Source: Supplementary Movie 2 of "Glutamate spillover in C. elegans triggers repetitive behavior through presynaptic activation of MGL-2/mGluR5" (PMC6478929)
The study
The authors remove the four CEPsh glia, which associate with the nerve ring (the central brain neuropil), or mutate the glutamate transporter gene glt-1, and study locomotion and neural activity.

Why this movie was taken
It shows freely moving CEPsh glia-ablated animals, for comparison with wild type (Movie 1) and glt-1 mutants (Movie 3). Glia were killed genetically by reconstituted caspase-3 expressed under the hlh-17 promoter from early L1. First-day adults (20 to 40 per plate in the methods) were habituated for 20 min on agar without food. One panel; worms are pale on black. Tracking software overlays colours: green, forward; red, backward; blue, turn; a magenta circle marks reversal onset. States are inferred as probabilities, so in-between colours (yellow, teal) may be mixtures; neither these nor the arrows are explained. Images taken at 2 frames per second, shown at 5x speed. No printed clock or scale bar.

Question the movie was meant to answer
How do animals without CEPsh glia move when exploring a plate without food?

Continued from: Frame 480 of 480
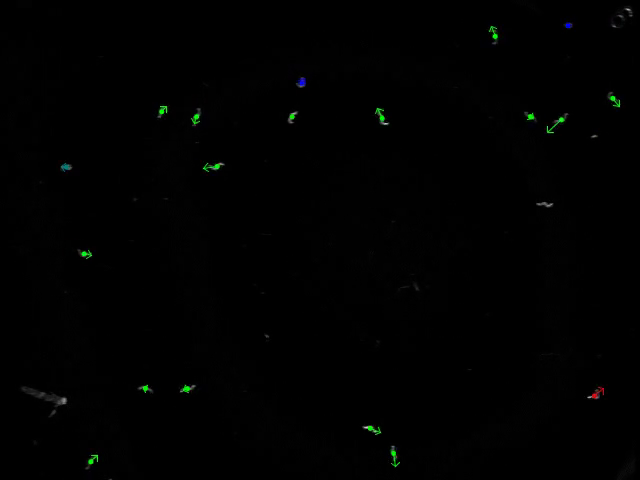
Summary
C. elegans explores by switching between forward runs (AVB/PVC circuits), backing (AVA/AVD/AVE) and deep turns. Glutamate helps trigger these switches, and CEPsh glia with GLT-1 probably limit its lingering. The movie shows posture and inferred state, not glia, glutamate or neurons. No images are repeated, so at two per second it lasts about 4 min.

The glia-ablated worms are unsynchronised at the start. By about 30 s, several complete backing, turn and forward sequences, so motor states and handovers survive. At about 106 s, every scored worm is forward, but this breaks up within about 9 s. From about 140 to 160 s, several worms reverse within seconds of resuming forward, some without visible contact. Forward bias returns near 209 s, loosens by 223 s and returns again by 231 s; three new reversals start by 237 s. Reversal onsets, including a cluster of four near 135 s and the lull after 223 s, are spread as expected for animals switching independently. The movie ends with 15 of 19 scored forward. Some worms steer through smooth arcs and sustain runs, but forward crawling is slow.

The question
The movie answers this once set beside Movies 1 and 3. Animals without CEPsh glia crawl forward, reverse, turn and steer, but reverse often, crawl slowly and explore little. Frames 59, 119 and 253 show complete sequences; frames 394, 418 and 446 follow intervals in which forward drive soon gives way to backing; frames 212 and 462 show that forward drive returns, and frames 195 and 354 show steering or longer runs.

Leaving out the one immobile animal, they start about 1.6 reversals per worm per minute, against about 0.4 in wild type and 1.4 in glt-1 mutants. A forward run lasts about 17 s on average, against 54 s and 28 s. Their median forward speed is about 40% of wild type, whereas glt-1 mutants keep about 80%; median net travel over 30 s is about a fifth and two thirds of wild type. Wild type was also filmed off food, so off-food search alone can't account for the difference. The shared rise in reversals fits loss of GLT-1 from these glia, but glutamate isn't measured, and the greater slowing suggests that ablation removes more than GLT-1. Each genotype is one movie, and contact, unscored animals, one-image reversal marks and forward scores in barely moving worms all limit the numbers.

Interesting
First, many turns follow forward crawling without scored backing (frames 230, 253, 324). Wild type does this too, for roughly half of its turns, and other work also scores omega turns not preceded by a reversal (PMC8570696), so the route itself isn't a glial defect. Per minute of forward crawling, ablated worms use it about twice as often as wild type, but glt-1 mutants don't. I'm moderately sure, since brief reversals could be missed. Faster imaging with AVA and RIV or SMD calcium recording would test it.

Second, reversals recur in isolated worms, notably the left-central one (frames 356 to 446). They look as if each cycle primes the next, but across the plate the chance of reversing is lowest in the first 3 s of a run and highest at about 6 to 15 s. I'm fairly sure that runs are cut short generally rather than by an immediate rebound. AVA imaging in ablated worms, with or without GLT-1 restored in other glia, would test the cause.

Third, the animals are slow, and activity differs greatly between them: one upper-left worm keeps one place and posture from about frame 20 to the end, and an unscored worm at the right flexes almost in place. Glia-ablated adults show locomotor pausing in other work, which ALA ablation can suppress; CEPsh processes sheathe the ALA-to-AVE synapse (PMC7261240). That could explain slowing that glt-1 loss doesn't reproduce, though injury, death or uneven ablation could explain single immobile animals. I'm sure of the immobility only. ALA removal in ablated worms, a touch test and a glial reporter would separate these.

